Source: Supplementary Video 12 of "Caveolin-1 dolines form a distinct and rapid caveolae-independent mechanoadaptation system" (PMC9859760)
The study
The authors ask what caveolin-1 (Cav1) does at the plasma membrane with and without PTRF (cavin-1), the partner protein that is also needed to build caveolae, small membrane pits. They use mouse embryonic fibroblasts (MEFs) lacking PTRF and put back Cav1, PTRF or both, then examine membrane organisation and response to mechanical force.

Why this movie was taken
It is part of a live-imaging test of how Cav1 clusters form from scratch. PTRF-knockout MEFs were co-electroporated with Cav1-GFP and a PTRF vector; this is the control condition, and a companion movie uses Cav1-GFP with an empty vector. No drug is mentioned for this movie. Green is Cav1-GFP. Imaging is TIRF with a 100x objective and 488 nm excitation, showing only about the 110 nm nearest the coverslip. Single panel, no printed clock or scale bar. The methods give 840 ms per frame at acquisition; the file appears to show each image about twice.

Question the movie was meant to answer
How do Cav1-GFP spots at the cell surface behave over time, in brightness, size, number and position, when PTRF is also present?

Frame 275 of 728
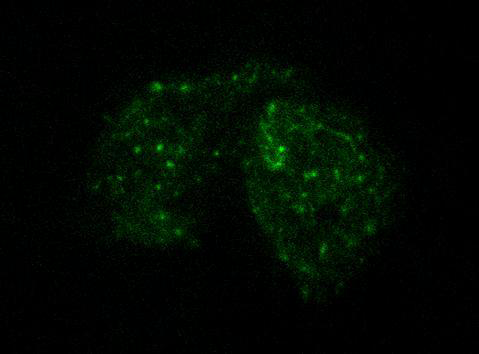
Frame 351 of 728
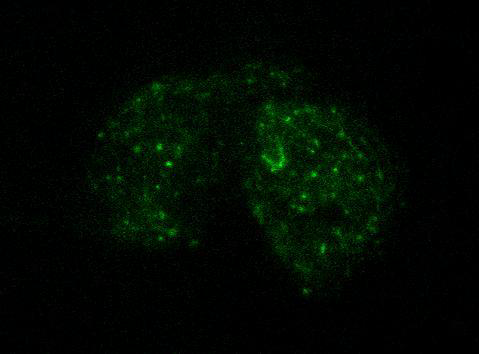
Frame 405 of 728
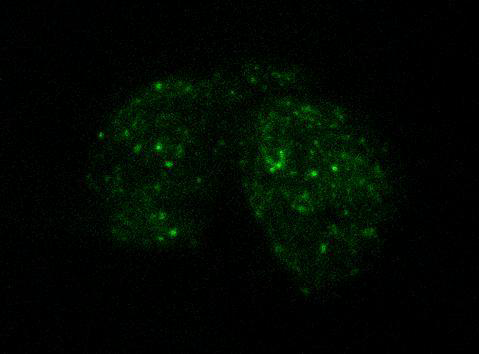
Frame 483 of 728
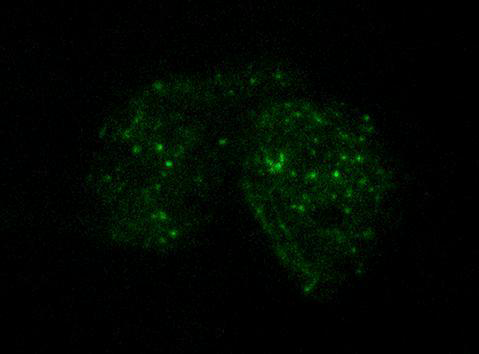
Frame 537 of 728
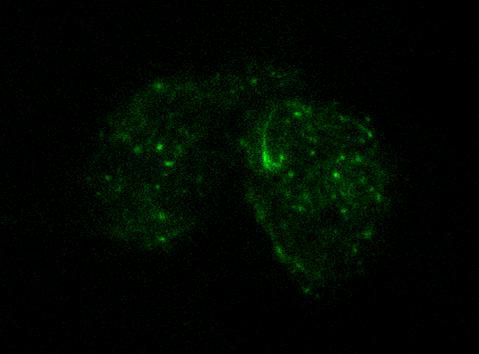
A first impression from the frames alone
A spot-like Cav1 assembly begins and ends as a strand. Seen: a short faint strand condenses into a compact spot (about 271-301). The spot then holds its site for over two minutes if images are doubled, and by 605-623 it extends a curved strand and stays elongated. For most of its life it looks like a stable caveolar cluster. Inference: spots and tubules may interconvert, so fixed position and small size alone may not identify caveolae, even with PTRF. A carrier docked over a caveolar cluster is an alternative.

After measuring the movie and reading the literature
Strand rounds into spot; second strand joins later
In one place in this cell a short caveolin-1 strand rounds up into a long-lived spot, but the later 'strand phase' adds new signal beside a spot that largely keeps its own, so it is not shown that the spot turned back into a tubule.

What this movie cannot settle comes first: PTRF is unlabelled, depth is not measured, and there is one channel. Whether these strands are tubules, whether the spot is a caveolar cluster, and whether objects dock or fuse are all untested. Conservation of material at the start was tested and is ambiguous.

The first reader proposed that one spot began and ended as a strand. The two ends look like different events.

The beginning is real. A faint strand at frames 267-271 is a round spot by 289-297. Fitted aspect ratio falls from 2.18 to 1.36, amplitude nearly triples, and fitted total signal rises little, 3450 to 3840. A fixed area rises more, by about 29%, on haze as large as the signal itself, and a thread touches the spot around 283-301, so some delivery is possible.

The spot then stays compact for about 300 file frames, though it wanders roughly 7 px while the image drifts about 1 px or less.

The ending is not simply a spot extending a strand. At 581-589 a separate faint object lies about 15 px below with a dip between, not completely dark. In a two-body fit, between frames 601 and 617 the strand gains about 4300 units while the spot loses about 560. Most of the added signal therefore came from elsewhere. Two maxima persist until about 689. Afterwards the head dims to about half while the strand body does not, so merging or transfer is possible. The strand brightens largely in place; its arrival is inferred.

Counts are small. Of 59 newly appearing compact tracks in this movie, 14 were flagged as starting elongated; after viewing all, only this one is a clear strand-to-round-spot event. In the companion movie without PTRF, 1 of 28 is clear and one weaker: a bright strand rounds up with its area signal within about 15%. In that cell rounding did not need PTRF. The full strand-spot-strand sequence was seen once only. The cyclodextrin movies were not resolved.

The paper does not report this in the text or figures I saw; Fig. 7 uses these movies for spot intensity and splitting. The nearest opened work shows Cav1 tubulo-vesicular carriers linked to peripheral pools; what is left as new is following individual strands as they round up.

My reading: rounding of one strand at the start, about 70%; a second strand joining or overlapping at the end, about 70%. It is a modest caution: a round, lasting Cav1 spot followed by brightness alone may hide a strand origin or a neighbour's signal. Two-colour imaging with tagged PTRF would be the next test.

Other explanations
A. Reversible spot-tubule conversion (first reader): for, one track with AR about 2 at both ends, residual signal in the gap, and later head loss; against, initial dip and strand signal far exceeding head loss. A tubule drawn from the spot but filled from elsewhere is not excluded. About 15% for the late phase.
B. Tubule tilting upright at the start: fits shortening and brightening; not excluded by one channel. About 15%.
C. Overlap without contact of an intracellular strand and a surface cluster: for, moving strands cross this area and another spot at (315,141) briefly gains a tail as a thread passes at f365-397; against, the association lasts f617 to the end. About 25% for the late phase, included within reading (2) rather than added to it.
D. Drift, focus, bleaching or compression: drift about 1 px, neighbours do not change shape together, bleaching cannot add signal. Under 5%. Video compression limits photometry.

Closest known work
Nearest: PMC3531403 (opened), Cav1 in tubulo-vesicular carriers moving to the periphery, with radial tubules joining perinuclear and peripheral pools in HeLa cells under cytochalasin B. Same: Cav1 strands and peripheral accumulations linked. Differs: replated or drug-treated cells, no single strand followed as it rounds into a minutes-long spot.
PMC10281672 (opened): Cav3-GFP spots precede tubules at one site in live myotubes; differs in protein, muscle rings, and tubule emanating from the site.
PMC4410672 (opened): TIR of endogenous Cav1-GFP/cavin-1-mCherry, static and motile structures, some multi-caveolar; no strand-to-spot change in the passages read.
PMC7939723 and PMC4921483 (opened): reviews; nothing on this in passages read.
PMC2171342: not available. Verma et al. 2010 (Cav1 tubules inhibited by cavin-1) is from memory only, a lead, not found.
Left as new: only the followed rounding of individual strands into persistent spots, 1 clear case here and 1 clear case in Video 11.

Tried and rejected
First automated search missed the target, so its counts on all four movies are discarded. Retuned search recovers it at start (f269) and late (f611), but 8% of mid-life points also pass AR>1.8. Main movie: 96 compact long tracks, 59 newly appearing, 14 flagged as starting elongated, 14 late; all flagged ones were displayed. Only the target is a clear strand-to-round-spot case; most others are faint, blurred or neighbours fitted together. The judgement is by eye, unblinded. Single-Gaussian late rise (4653 to 14674) rejected because two bodies are fitted, and replaced by head/strand ROIs and a two-body fit. Measurements against my reading: 29% ROI rise and haze at the start, thread contact at f283-301, fitted signal loss in Video 11, gap not fully dark, head decline after f681, no visible travel of the late strand.

